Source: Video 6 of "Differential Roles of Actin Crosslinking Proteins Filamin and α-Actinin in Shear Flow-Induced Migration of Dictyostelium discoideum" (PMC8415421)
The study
The authors expose single vegetative Dictyostelium amoebae, attached in a fluidic chamber, to fluid flow and ask whether the actin crosslinking proteins filamin (ddFLN) and α-actinin take part in how cells respond to this mechanical stimulus.

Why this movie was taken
It examines a version of filamin lacking its actin-binding domain (ddFLNΔABD), tagged with mCherry. Grey-level brightness shows where this protein is. Left panel (WT): a wild-type cell, which also has its own filamin. Right panel (fln-): a filamin-null cell, with no filamin of its own. Epifluorescence, RFP filter set, 630X magnification, one frame every 3 s, 20 frames. The printed clock (min:s) runs from -00:12 to 00:45. Flow at about 45 dyn/cm2 was applied at time 0 for 2 s; in this study flow runs from right to left. The focal plane sometimes shifts slightly in the frame just after stimulation. No scale bar is visible in the frames seen.

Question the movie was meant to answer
Where is filamin without its actin-binding domain before and after a brief pulse of flow, and does this depend on whether the cell has its own filamin?

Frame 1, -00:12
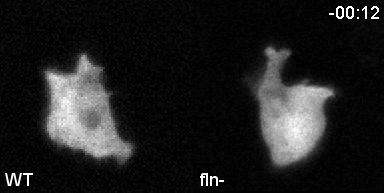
These are two attached amoebae at rest, each moving by polymerising actin into protrusions at some edges while myosin II contracts the cortex elsewhere. Filamin ties this network together: it is a homodimer, with an N-terminal actin-binding domain and a rod of six immunoglobulin-like repeats, joined to its partner through the last repeat, so each dimer bridges two filaments. ddFLNΔABD keeps the rod but cannot grip actin itself. In the wild-type cell it could still pair with native filamin and be carried to actin, or reach the cortex through other rod partners; in the filamin-null cell only the second route remains. The flow pulse will test whether mechanical stimulation recruits it by either route.

Twelve seconds before flow, ddFLNΔABD looks largely cytosolic in both cells: it fills the body and extends into the protrusions, with no continuous cortical rim. The wild-type cell's pointed projection is a little brighter than the zone behind it, a hint of local enrichment at most, since in epifluorescence thicker regions also look brighter. The round, dim area is probably the nucleus or a vacuole that excludes the protein. The filamin-null cell still builds a slender, forked protrusion, so it can protrude without filamin.

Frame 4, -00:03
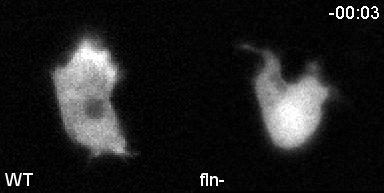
The wild-type cell pushes out a broad pseudopod before any flow arrives, and ddFLNΔABD gathers in it. Within 3 s the gap between its two projections fills with a bright cap; over the next 6 s the protein concentrates toward the advancing margin while the opposite end narrows. The cap outshines the cell body, so the earlier hint of enrichment now looks real, although extra thickness could contribute without a volume marker. Since the truncated protein cannot grip actin, it is probably carried there by pairing with native filamin bound to new pseudopodial actin; actin itself is not imaged here.

The filamin-null cell also remodels: its fork collapses into one thin, bent process and a small protrusion rises from the opposite shoulder. Yet ddFLNΔABD stays dim in both and brightest in the cell body, as expected of cytosolic protein following thickness. This fits a need for native filamin, though these protrusions are much thinner than the wild-type pseudopod. Enrichment at the wild-type front therefore does not require flow.

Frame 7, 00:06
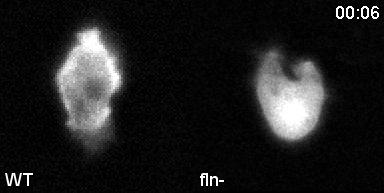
The pulse sends ddFLNΔABD to the cortex of the wild-type cell. At 3 s it is still mostly diffuse outside the front; by 6 s a rim lines both flanks of the front two-thirds while the interior dims. Total signal hardly changes, so protein moves from the cytosol rather than being added. The rim is strongest on the upstream flank, where a small protrusion came and went at 0 to 3 s, and weak or absent around the hazy rear, perhaps out of focus. Recruitment is therefore broader than the earlier pseudopod cap, which persists. In other work, brief shear triggers rapid cortical actin assembly; native filamin probably binds that new actin and brings its truncated partner along. A second excluding compartment appears in the rear half.

The filamin-null cell looks blurred and dimmer at 3 s, so the upstream-side process seen then may simply have come into focus. By 6 s, back in focus, its thin processes are gone, leaving two blunt lobes, and ddFLNΔABD fills the thick body with no rim. This fits a need for native filamin as carrier. However, in the study's companion movie a filamin-null cell also lacks the rim of Ras-binding reporter seen in a filamin-expressing cell, so the null may assemble less actin to bind. Its thickness could also hide a weak rim.

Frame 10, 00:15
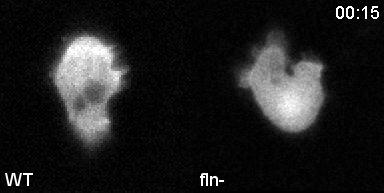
The wild-type cell is now releasing ddFLNΔABD from its cortex, so the flow response is transient. The rim is still strong around the front half at 9 s, weakens first along the rear flanks, and by 15 s is mostly gone, while the interior brightens and both excluding compartments, probably nucleus or vacuoles, stand out against refilled cytosol. In other work, shear-induced cortical actin disassembles within tens of seconds; native filamin probably loses its binding sites and its truncated partner leaves with it. The cell has also stopped creeping: its rear holds still and its front rounds into a broad dome, drawing back by about 6% of cell length. Some protein remains there and in small projections on the upstream flank, where actin is probably still assembling. The hazy rear refills, so it had not retracted.

The filamin-null cell keeps creeping without a pause. It squares off its upstream-side lobe, then sprouts a small downstream protrusion by 12 s and another from the neighbouring lobe. ddFLNΔABD forms no rim, but at 12 s the squared lobe has a thin edge about 7% brighter than its interior, faint beside the wild-type rim and possibly only a steep or folded margin. The cell body dims as the cell spreads, while total signal barely falls, so flattening explains it better than bleaching.

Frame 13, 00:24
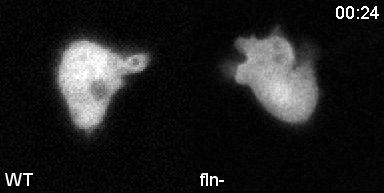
The wild-type cell completes its return to a cytosolic state, then restarts local protrusion. By 21 s ddFLNΔABD fills the body almost evenly, and even the cap that predated the flow has dissolved into a broad dome that no longer advances, so that front has probably stopped building actin. The rear now begins to draw in. The larger excluding compartment persists while the smaller one fades. From the upstream flank, the cell extends a thin spike at 18 s that becomes a curved, bright-edged loop at 21 s and a ring around a dim centre at 24 s. This may be a macropinocytic cup folding over fluid, but closure is not proven. Its walls outshine its centre but not the cell body, so they could be thin folds holding cytosolic protein rather than sites of enrichment.

The filamin-null cell enlarges blunt lobes on its downstream side, while its upstream-side lobe fades to a faint veil, probably out of focus or very thin. ddFLNΔABD fills the downstream lobes without capping them, which makes thinness a weaker explanation for the earlier lack of enrichment.

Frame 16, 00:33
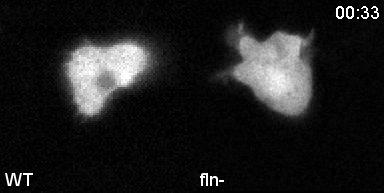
The wild-type cell turns its upstream flank into a broad pseudopod, and ddFLNΔABD again concentrates where the cell is protruding. The ring's dim centre gives way to a tip brighter than the body at 27 s; over the next 6 s the protrusion becomes about 1.7 times wider with little further advance, while the opposite flank and the tapered end draw in, so cytoplasm probably flows into the new lobe. The enrichment moves from the tip to a patch on the lobe's rearward edge, suggesting native filamin follows shifting actin assembly, although thickness may contribute. A small dim spot behind the tip at 27 s could be an internalised vesicle, but the ring may equally have been an early fold of this pseudopod, so the macropinocytic reading is weaker. No cell-wide rim returns, which separates this local recruitment from the transient flow response.

The filamin-null cell partly fills the notch between its downstream lobes and sends out thin spikes from both sides. ddFLNΔABD stays faint in them and brightest in the thick body.

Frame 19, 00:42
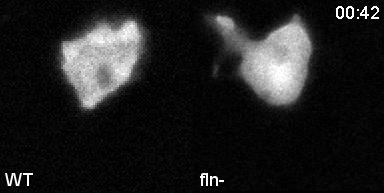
The wild-type cell now splits its protrusive activity among several edges, and ddFLNΔABD follows. It fills the upstream lobe at 36 s, then by 39 s forms a sharp band along the flank parallel to the flow, which has advanced; by 42 s the band divides into two projections. A downstream corner also brightens, while the lobe's earlier patch shrinks to a spot on the upstream edge without disappearing. These margins outshine the cell centre, so thickness alone explains them poorly; native filamin probably carries its truncated partner to new actin there. The patches leave gaps, unlike the flow-induced rim, so this looks like ordinary protrusion.

The filamin-null cell merges its blunt lobes into the body and builds a long downstream process from a faint veil. A neighbouring spike becomes beaded at 36 s, its tip about twice as bright as its stalk, then fades by 42 s. In the longer process a bright spot appears at 39 s and a larger swelling at its tip by 42 s, still dimmer than the cell body. Cytoplasm pooling in beads and thick tips, or better focus, could explain this, but weak recruitment through rod partners cannot be excluded. There is still no cortical rim.

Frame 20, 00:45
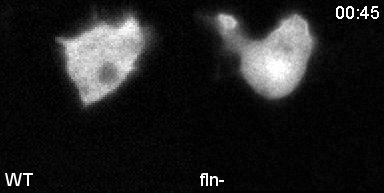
The wild-type cell ends the movie with only local, short-lived enrichment of ddFLNΔABD. In 3 s its downstream-corner patch fades as a short spike emerges there, the band along the flank evens out, and the projection nearest the upstream side remains brightest. Native filamin and its partner are probably leaving edges where actin assembly has slowed. The excluding compartment stands out in a nearly even cytosol, and no cell-wide rim has returned.

The filamin-null cell broadens its pointed upstream-side projection into a blunt lobe while its opposite margin draws in and the beaded spike has nearly vanished. ddFLNΔABD stays brightest in the thick body. The downstream process keeps its bright tip, still no brighter than the body, and a short, thin line edges the new lobe, about 14% above the lobe behind it. A similar, fainter edge lined a lobe at 12 s, so such lines recur at blunt margins. A fold or steep edge could explain them, although weak, filamin-independent recruitment remains possible. For the broad, transient flow response, however, this pair still shows a rim only where native filamin is present.

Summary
Filamin dimers crosslink cortical actin. ddFLNΔABD cannot grip actin itself, but it could be carried there by native filamin. At -00:12 it is largely cytosolic in both cells. By -00:03 the wild-type cell pushes out a pseudopod capped with the protein, before any flow. At 00:06, six seconds after flow began, ddFLNΔABD lines both flanks of the front two-thirds of the wild-type cell while the interior dims and total signal hardly changes. In other work, brief shear triggers cortical actin assembly, so native filamin probably binds that actin and brings its truncated partner along. The rim weakens from the rear, is mostly gone by 00:15 and has dispersed by 00:21; the cell stops creeping meanwhile. It then resumes local protrusion: a ring-like projection at 00:24, a broad lobe by 00:33 and several enriched edges by 00:42. The filamin-null cell keeps creeping and remodelling throughout, so it moves without filamin, yet ddFLNΔABD stays brightest in its thick body and never forms a cell-wide rim.

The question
The movie answers partly. In the wild-type cell, ddFLNΔABD is mostly cytosolic before flow, with enrichment at a spontaneous pseudopod (-00:03). It moves to most of the cortex at 00:06 to 00:09, leaves by about 00:15 to 00:21, and later returns only to local protrusions. Full-length filamin in the study's companion movie follows a similar course: strongest at the edge around 00:09 and dispersed by 00:21. In the filamin-null cell ddFLNΔABD stays cytosolic, with no rim at 00:06 or later. Flow-induced recruitment therefore appears to depend on native filamin, most simply through dimerisation by the last rod repeat (PMC2978108). A second explanation remains. In another companion movie the Ras-binding reporter RBD-GFP forms a rim at 00:06 in a filamin-expressing cell but not in a filamin-null cell, so the null may respond less and offer less actin to bind. There is also one cell of each type, the null is thick, focus shifts at 00:03, and actin is not imaged.

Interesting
First, the wild-type cell creeps steadily before the pulse, but its centre stays put from about 00:06 to 00:18, its front draws back, and the next large pseudopod grows from the upstream flank. The null cell creeps on without a pause. The broad cortical response may briefly stall movement and reset polarity by drawing on shared actin or its regulators. My confidence is low, with one cell each and spontaneous pseudopod turnover. Tracking many pulsed and unpulsed cells with an actin reporter would test this.

Second, the lack of a rim in the null cell could mean a missing carrier or a weaker response. Filamin may act upstream as well as riding on actin: it is needed to bring down RasD, and the version lacking the actin-binding domain still does so (PMC2211301). My confidence is moderate that both explanations must be considered and low on which dominates. Imaging actin with ddFLNΔABD in null cells, and testing a version that also lacks the dimerising repeat in wild-type cells, would separate them.

Third, the null cell shows thin bright edges on blunt lobes at 00:12 and 00:45 and a bright process tip from 00:39. These edges are only about 7 to 14% above the lobe, and the tip is no brighter than the body. Rod partners might recruit ddFLNΔABD weakly, but thickness or folding is equally plausible. Ratio imaging against a cytosolic marker, ideally by confocal, would distinguish these.

